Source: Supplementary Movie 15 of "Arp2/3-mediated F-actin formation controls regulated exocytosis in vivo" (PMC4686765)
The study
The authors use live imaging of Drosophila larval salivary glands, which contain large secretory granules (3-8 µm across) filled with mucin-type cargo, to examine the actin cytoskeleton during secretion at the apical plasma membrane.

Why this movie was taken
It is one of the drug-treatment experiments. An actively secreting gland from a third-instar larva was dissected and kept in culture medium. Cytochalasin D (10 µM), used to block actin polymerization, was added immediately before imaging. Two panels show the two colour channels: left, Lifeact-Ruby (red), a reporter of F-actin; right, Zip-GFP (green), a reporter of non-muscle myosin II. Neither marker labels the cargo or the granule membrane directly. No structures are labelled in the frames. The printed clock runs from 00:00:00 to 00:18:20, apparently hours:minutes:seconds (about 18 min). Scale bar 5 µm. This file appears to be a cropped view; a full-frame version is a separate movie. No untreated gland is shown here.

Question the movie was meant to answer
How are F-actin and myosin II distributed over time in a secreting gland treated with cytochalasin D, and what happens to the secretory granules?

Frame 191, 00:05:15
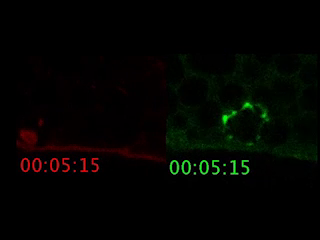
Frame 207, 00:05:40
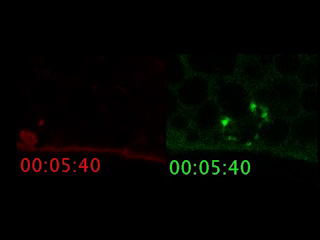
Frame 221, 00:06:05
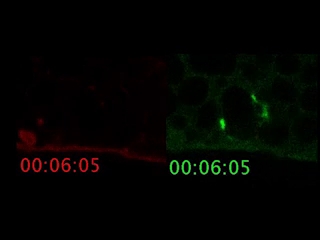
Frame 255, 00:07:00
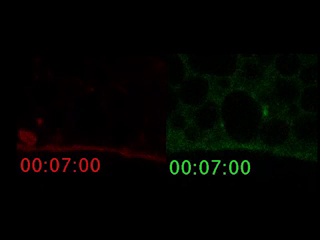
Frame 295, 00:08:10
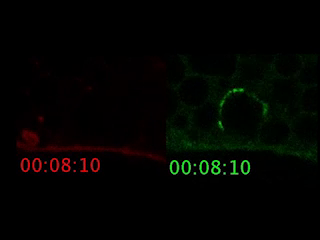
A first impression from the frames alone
Apparent mergers occur across boundaries that carried clustered or thinning myosin, while a nearly bare contact stays closed. Seen: three openings share a sequence. A myosin-marked boundary becomes thin or straight between clusters, then disappears within seconds as the neighbouring void expands (about 5:30-6:05, 10:40-11:05, 13:35-13:50). The contact between the compartment and the third granule, mostly bare apart from a patch at its edge, keeps separate outlines to the end. Inference: local tension may press granules together or expose bare membrane and so favour compound fusion. Equally, fusion may come first and cause the myosin link to snap. The number of events is very small.

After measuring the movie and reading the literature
The granule wall without myosin opens later too
In one actin-poisoned fly salivary gland cell, granules merged across three walls that had carried myosin, but the bare wall that seemed to stay shut also opened about 13 minutes after the short movie ends, so the apparent contrast between the two kinds of wall came partly from where the clip was cut.

Tests that are missing come first. No movie labels membrane and myosin together, none inhibits myosin, and there are too few contacts to compare opening rates. So cause is untested, and what follows concerns one cytochalasin-treated cell plus one latrunculin septum.

When actin assembly is blocked in the fly salivary gland, granules joined to the apical surface stall, swell and swallow neighbours. The first reader saw three mergers cross myosin-marked walls while one nearly bare wall stayed shut, and suggested that tension might favour merging.

The three mergers are there, 3 of 3. Each wall's final loss takes 5-15 s. They do not share one sequence: the first wall falls from 85 to 37 some 20-40 s before opening, the third fades from 58 to about 33, and the second brightens to 104 and vanishes in the next 5-10 s. At 5 s per time point, whether myosin broke before or after fusion cannot be decided.

The contrast fails, 0 of 1. The crop ends at 18:20; the full-frame version follows the same cell for longer. There the bare wall also opens, at about 53-56 min, roughly 12-14 min after the crop ends, its faint signal falling from 3-5 to 1-2 as the voids join. An upper-right neighbour opens at about 46:20 across a wall then without visible myosin. Altogether 5 of 5 scored walls opened, 2 of them bare at the time; a coated ring in that movie reaches 107. In latrunculin, 1 of 1 coated septum stayed closed about 8 min, then opened as its signal fell from 157 to 37.

Some measurements go against my reading. Coated walls opened about 2.5-4 min after coating, the bare one only after more than 20 min. The upper-right wall had been coated some 6-7 min earlier, and myosin lay on the compartment side of the third contact early in the crop, so neither is a never-coated wall. The last opening is low in contrast.

The simplest account is ordinary compound fusion, seen also with labelled cargo. Coated rims are what early mergers have to cross, and the crop stopped before the bare wall opened. The paper reports compound fusion and prints this series in Supplementary Fig. 5b and the latrunculin septum in Fig. 3c. Neither these nor the papers I opened relate septal myosin to merging. Nothing new is established; whether a wall's myosin changes how long it lasts, in either direction, remains an untested question.

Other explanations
(a) Myosin tension favours fusion. For: boundary 2 brightens and straightens just before opening; coated walls opened sooner than the bare contact. Against: 2 of 5 openings in the cell were bare at the time; 8 min wait in latrunculin; signal falls before opening at boundaries 1, 3 and the latrunculin septum. Direct test (Rho kinase inhibition, cutting) not run. About 10%.
(b) The residual coat hinders fusion and walls open when it gaps or clears. For: fading first in boundaries 1, 3 and latrunculin; upper-right wall opens 6-7 min after its coat faded. Against: boundary 2 opens 5-10 s after peak brightness; the bare contact stayed closed over 20 min. About 15%.
(c) Fusion first, myosin link snaps afterwards. Cannot be ordered at 5 s (10 s in latrunculin) without a membrane label; fits boundary 2 best. No probability claimed; compatible with the main account.
(d) Partition moves out of the focal plane. Against: neighbours and apical line stay put, retracting clusters stay sharp, the joined void rounds up. About 3% for the three crop events, about 10% for the third-contact opening.
(e) The bare contact was already open by a narrow neck in the crop. For: no resolvable septum at 10:40-13:20 and a myosin rim on the third granule from about 9:45. Against: a faint septum at 14:00-18:20 and until about 53 min in the full frame. About 15%; it too would undo the contrast.

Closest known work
PMC4686765 (source; opened by search words), the nearest: this same movie, compound fusion when actin is blocked; does not relate it to septal myosin. PMC10501449 (opened by search words): same gland; vesicles fuse one after another onto a fused vesicle after SNX1, SNX6, CenB1A or Synd knockdown, rarely in wild type; Zipper knockdown or Y-27632 gives stalled vesicles and altered pores; passages read do not score compound fusion by septal myosin. PMC7348895 (opened by search words): review, compound exocytosis onto zymogen-granule ghosts. PMC4359923 and PMC10038153 (search openings only): actomyosin on fused vesicles. Left as new: nothing established; only the untested question whether a wall's myosin alters its time to opening. I found no paper on that in checks.

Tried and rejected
Bare contact already open in the crop: ambiguous, septum faintly visible again later, not adopted. 'All myosin walls fade before opening': fails at boundary 2. Scoring septa in the left part of full-frame CytD and in full-frame latrunculin: too coarse. Cargo movie: mergers seen, no myosin label. Untreated movie: one coated granule that shrinks without merging, no comparison. Repeated display frames checked: about three file frames per 5 s time point. Not run or not possible here: opening rates of coated and bare contacts over many cells, membrane label, myosin inhibition, laser cutting.

